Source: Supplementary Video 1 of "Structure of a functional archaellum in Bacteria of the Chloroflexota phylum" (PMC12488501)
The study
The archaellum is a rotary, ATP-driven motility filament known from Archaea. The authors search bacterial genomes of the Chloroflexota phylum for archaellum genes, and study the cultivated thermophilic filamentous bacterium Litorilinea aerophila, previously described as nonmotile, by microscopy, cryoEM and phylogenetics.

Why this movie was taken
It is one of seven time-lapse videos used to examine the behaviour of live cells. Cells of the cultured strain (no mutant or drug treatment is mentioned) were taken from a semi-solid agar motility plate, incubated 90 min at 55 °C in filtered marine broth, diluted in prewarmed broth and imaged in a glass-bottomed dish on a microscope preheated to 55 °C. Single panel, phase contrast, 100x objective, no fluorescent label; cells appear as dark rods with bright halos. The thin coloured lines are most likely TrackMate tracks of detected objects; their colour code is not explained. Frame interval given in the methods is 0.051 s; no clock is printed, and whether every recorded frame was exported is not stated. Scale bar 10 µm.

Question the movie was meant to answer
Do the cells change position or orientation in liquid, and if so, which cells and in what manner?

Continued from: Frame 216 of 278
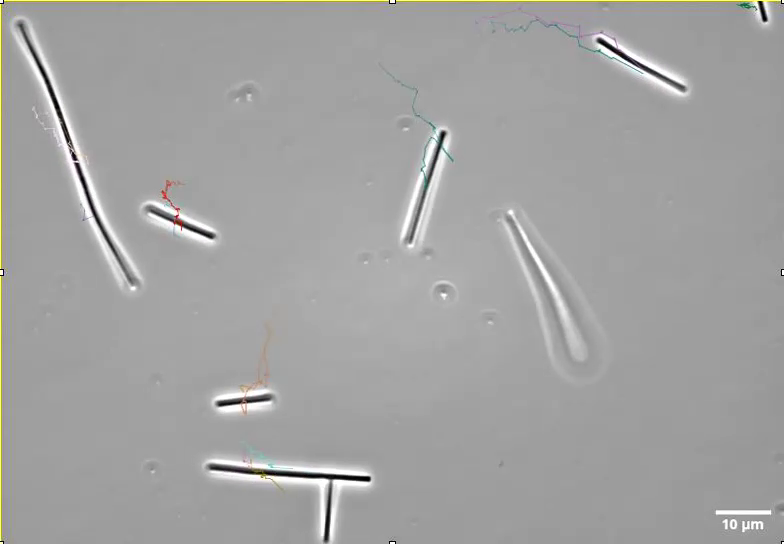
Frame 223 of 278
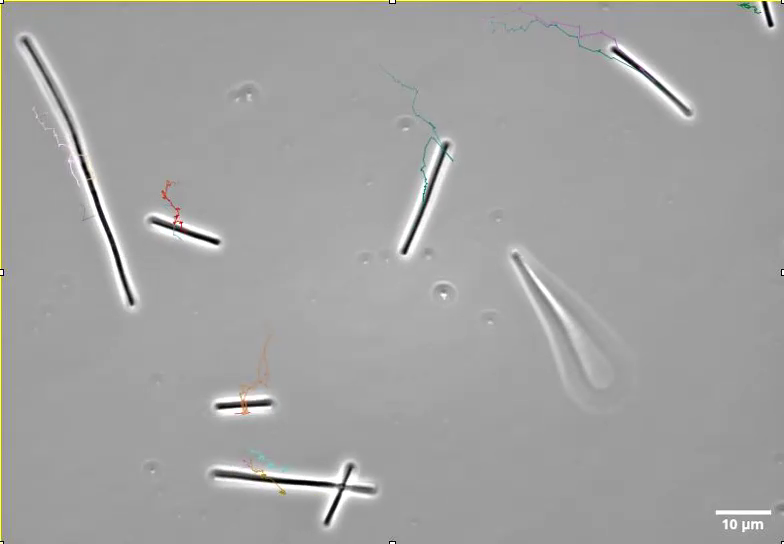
The rod that met the 29 µm filament in a T now slides across it, so the filament does not block it, but it loses most of its speed. This rod, about 11 µm long, pokes its tip past the filament and turns roughly 20° over about 0.15 s nominal, most of it in one frame gap that may hide a missing frame. It then nearly stops advancing for the last 0.2 s, leaving the two in an X. The filament's end beyond the crossing pales as the tip arrives, as if tipped out of focus. Contact or fluid coupling could explain both changes, but the rods may also overlap at different depths.

The defocused rod keeps near 19 µm/s, blurred end leading. The 51 µm rod advances about 3 µm as its bow passes through an S shape to the opposite side. The 18 µm rod progresses similarly while turning 10°. The shortest rod turns back about 13° across that same long gap, with little travel.

The filament and former partner both shift 1–2 µm the same way while debris stays put, so weak flow probably carries them.

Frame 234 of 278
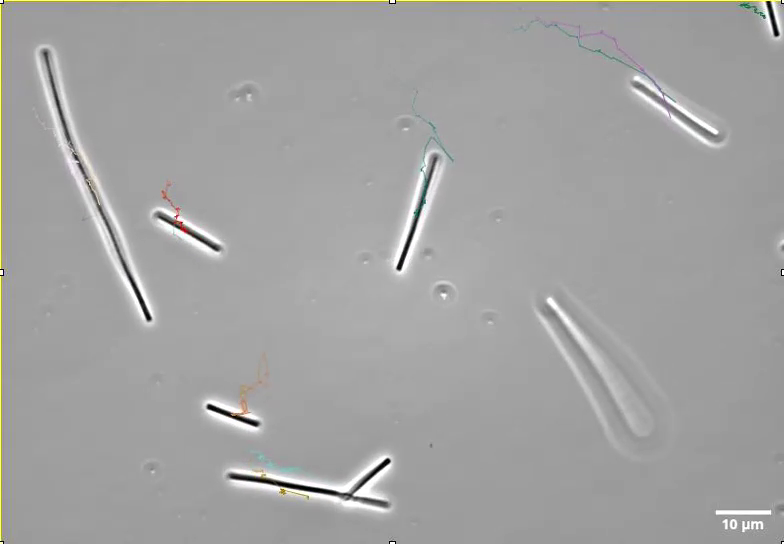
The rod that stalled across the 29 µm Litorilinea filament moves most of its length past it, but does not come free. It advances about 6 µm in a nominal 0.55 s until only its trailing end overlaps, and turns about 25°, mostly in the last 0.2–0.3 s as that end reaches the filament. Its tail probably snags there and acts as a pivot. The filament's end beyond the crossing stays pale throughout, beginning to darken only at the last frame, so it remains tipped out of focus while the rod overlaps it. That favours contact or close fluid coupling over chance overlap, without proving it. The filament slides about 3 µm, perhaps partly dragged and partly drifting.

The 51 µm rod gives a clear sign of rolling: its bow straightens, its lower end fades, then it bows to the opposite side, as a bent body would after about half a turn, while it advances about 4 µm. Active flexing could look similar.

The shortest rod pivots about 23°, mostly late; the former partner turns about 10° early, then holds. The defocused 29 µm rod keeps near 19 µm/s as its trailing end also loses focus, and the 18 µm rod moves out of focus while advancing about 7 µm, so both are changing depth.

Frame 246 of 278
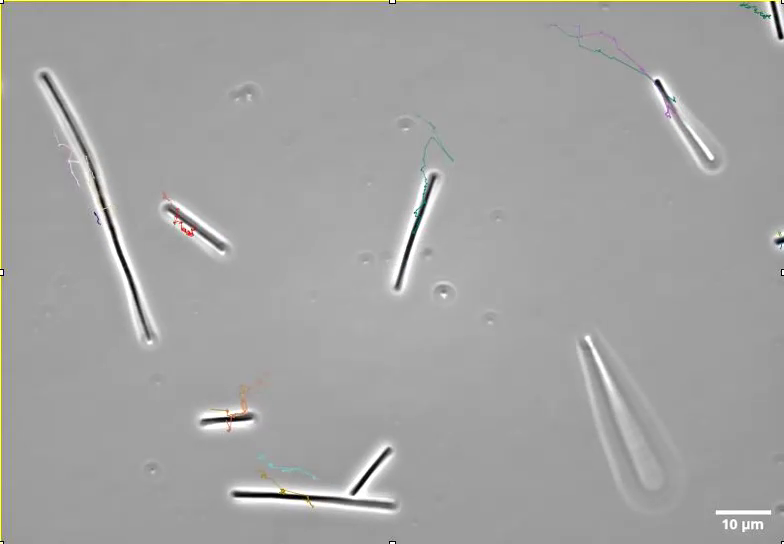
The short rod and the 29 µm filament come apart, but only just. The filament's pale end first darkens back into focus while the rod's tail still overlaps it. The tail then slips off: across a single frame gap, which may hide a missing frame, the rod swings about 12° and the filament turns back a few degrees. This joint change strengthens the case for contact or close fluid coupling. The rod then rocks with its tail beside the filament, gaining little, and the filament's end pales again at the close, so the rod may still be held there or its thrust may be weak.

The 51 µm rod bows back to its earlier side while advancing about 4 µm, its ends fading in turn. The bend's return, about 1.2 s nominal after it last crossed that way, supports rolling at roughly 0.8 turn per second.

The shortest rod pivots about 25° in alternating swings, its ends trading focus, with little travel. The 18 µm rod turns 20–25° early, then holds, tail sharp and front blurred, so it is tilted in depth. The defocused 29 µm rod slows to near 15 µm/s while veering about 12°. Its former 19 µm companion gains 3.5 µm end-first.

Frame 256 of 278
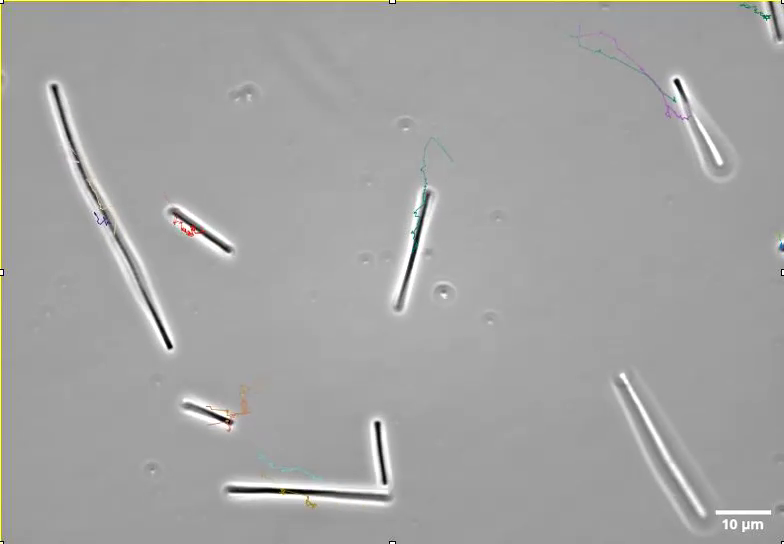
The short rod and the 29 µm Litorilinea filament have not separated for good: the short rod's tail returns to the filament, overlaps it again and slides about 5–6 µm toward the filament's end as the rod turns about 45° in a nominal 0.5 s. Most of the turn takes about 0.2–0.25 s, far faster than diffusion. The filament's end stays pale while the tail travels along it, as in the first overlap, which again suggests that the two press on each other. The travelling tail argues against one fixed anchor; sliding contact or off-axis thrust fits better. The filament shifts only about 1 µm, and a small gap opens at the end.

The 51 µm rod's bow flips side once more while it advances about 3 µm and its front end comes into focus. Its bow and S shapes keep following each other in the same order, as a twisted, bent body would while rolling one way at roughly 0.8 turn per second. A bending wave along the body could mimic this.

The shortest rod turns nearly 30° in a sawtooth, swinging forward and partly back, and gains about 3.5 µm, roughly end-first. The defocused 29 µm rod covers about 9 µm (near 18 µm/s) while its fanned front narrows, so it is levelling toward focus.

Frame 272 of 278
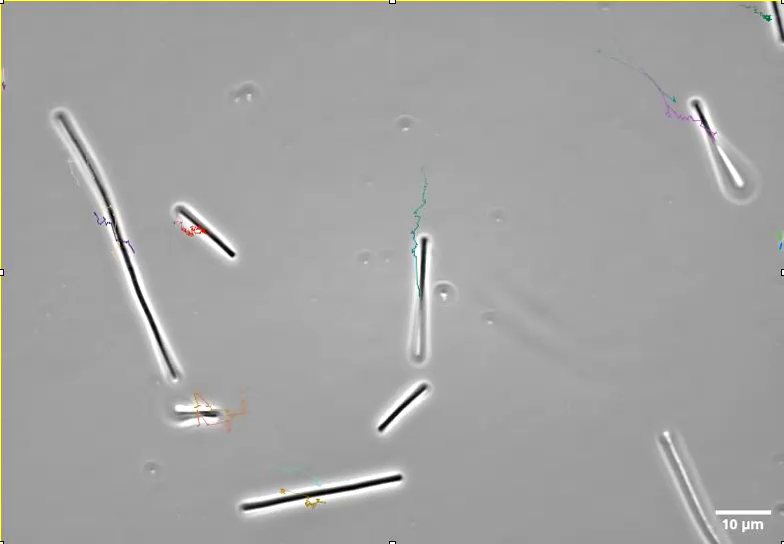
The short Litorilinea rod finally breaks away from the 29 µm filament. A gap widens, and the rod swims about 9 µm clear in a nominal 0.8 s (near 11 µm/s), so its thrust was not weak; contact or fluid coupling probably held it back. It turns about 50° as it leaves, much of it with the filament already behind it, which needs no contact pivot and fits off-axis thrust. The filament's pale end sharpens soon after the gap opens, and the filament tilts about 14° the opposite way and keeps turning after separation.

The rod in mid-field gains about 9 µm while its leading end fans out of focus, pitching through depth. The shortest rod turns nearly 20°, mostly early, then one end blurs and doubles. The 51 µm rod advances 5 µm and its bow flips late, after a longer wait than before. Its two half-turns are unequal, but the full turn still takes about 1.4 s, close to earlier ones, so fairly steady rolling still fits.

A very faint, elongated shadow crosses some 50–60 µm, far faster than any focused rod and in the same direction as earlier deep objects, so deeper flow probably carries it.

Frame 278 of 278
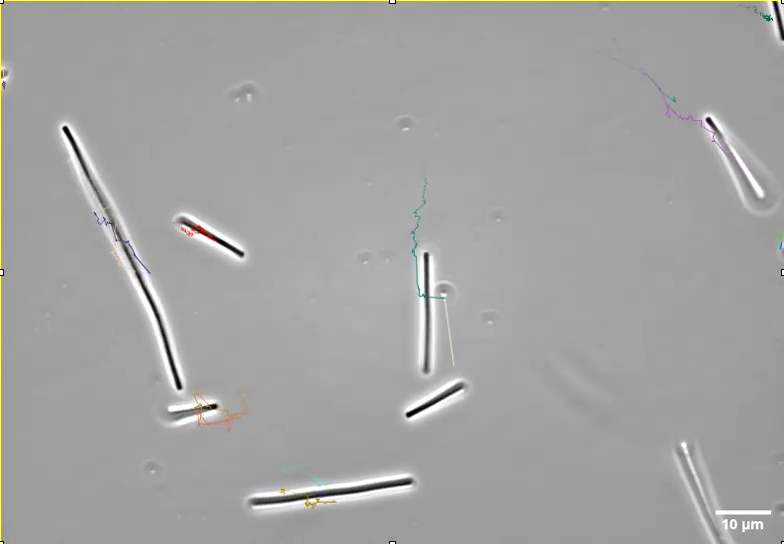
The short Litorilinea rod keeps swimming after leaving the 29 µm filament: it gains about 6 µm in a nominal 0.3 s (near 20 µm/s) and turns about 15°. The largest step, about 10°, spans a frame gap that may hide a missing frame, so both the turn and the speed may be less abrupt than they look. With no neighbour touching it, off-axis thrust still fits the turn. Most other rods shift 1–2 µm or more toward the same side, so drift may add to its speed.

The mid-field rod advances about 2.5 µm as its fanned leading end swings aside, then levels into focus. The 51 µm rod gains a similar distance: its rear end sharpens while the stretch ahead pales, as a bent, rolling body would. The filament turns only about 5°.

The faint shadow continues roughly along its long axis at over 40 µm/s, in the direction of the general drift, so a deep current is likelier than swimming.

Overall, cells of very different lengths swim, turn and stall independently, with no clear sustained reversal. This is active motility superposed on flow, but whether an archaellum drives it needs other evidence.

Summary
Litorilinea rods move through liquid by alternating end-first swimming, stalls and turns, as expected if each body carries its own propulsion, while a current that is weak near the glass probably carries some of them. A rotating filament would push on the liquid while the body counter-rotates, but no filament or motor is visible. Times are nominal; movement is about twice as large across every fourth frame gap, as if one recorded frame in five were missing, so true times may be a quarter longer and speeds a fifth lower.

By 0.6 s (frame 13), neighbours travel in different directions. Around 2 s the shortest rod pivots nearly 50° within about 0.2 s. Around 3.6–5.3 s it swims about 18 µm along a curve, and by 6.4 s a defocused rod exceeds 20 µm/s. From about 8.5 s a 51 µm body advances while its bow changes sides. Between 11 and 14 s, a short rod meets the 29 µm filament, slides across it, lingers, then swims away.

Flow matters. Faint, far-out-of-focus objects cross at about 50–100 µm/s or more, mostly broadside and always toward the same side (frames 25–41, 57–83, 87–113, 256–278). The 29 µm filament and the slow "former partner" end displaced about 28 µm in nearly that direction, and the fastest defocused rods also head that way, so much of their travel may be carried.

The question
Yes, cells change both position and orientation, and the movie answers this clearly for rods that run against the drift. In frames 1–17 one rod swims past a neighbour in the opposite direction; in frames 25–39 a long rod advances end-first against the drift; in frames 234–278 the shortest rod works its way left, end-first, while the filament and partner drift right. Most rods turn, often faster than diffusion allows (frames 31–39, 55–71). Travel is mainly end-first at roughly 5–20 µm/s, with wobbling, depth changes and no sustained reversal; the long rod that left the field came back by pivoting with the same end in front.

For the slowest cells, and for the speed of the defocused ones, it answers only partly. The movie has no nonmotile control and does not identify the motor. Other work finds archaella at the poles of these filaments (PMC13319060), which would suit end-first propulsion.

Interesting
First, the 51 µm body's bow and S shapes follow each other in a constant order, one full cycle per 1.2–1.4 s nominal for four cycles (frames 167–278). A flat bow flexing back and forth would not do this; a bent, twisted body rolling against a rotating filament would. I am fairly sure of the cycle and moderately sure of the rolling, since a bending wave could mimic it. Faster imaging in three dimensions, with labelled filaments, would separate them.

Second, speed does not follow length: the 51 µm body travels, while the shorter 29 µm filament hardly progresses. Motor number, position or activity may differ, but so may height in the current, since the 51 µm body moves with the drift. Tracking many rods while staining filaments, with flow at each depth measured using beads, would test this.

Third, the short rod lingers at the filament, the filament's end goes out of focus during most of their overlap, and both reorient as they separate (frames 216–272). Fluid coupling might hold them, or surface structures might snag: hook-tipped filaments about 180 nm long at the poles, and Tad-like pili, are described in this species (PMC13319060). I am fairly sure they interact, but not how. Depth-resolved imaging of many encounters, comparing cells lacking each structure if obtainable, could distinguish contact from flow.

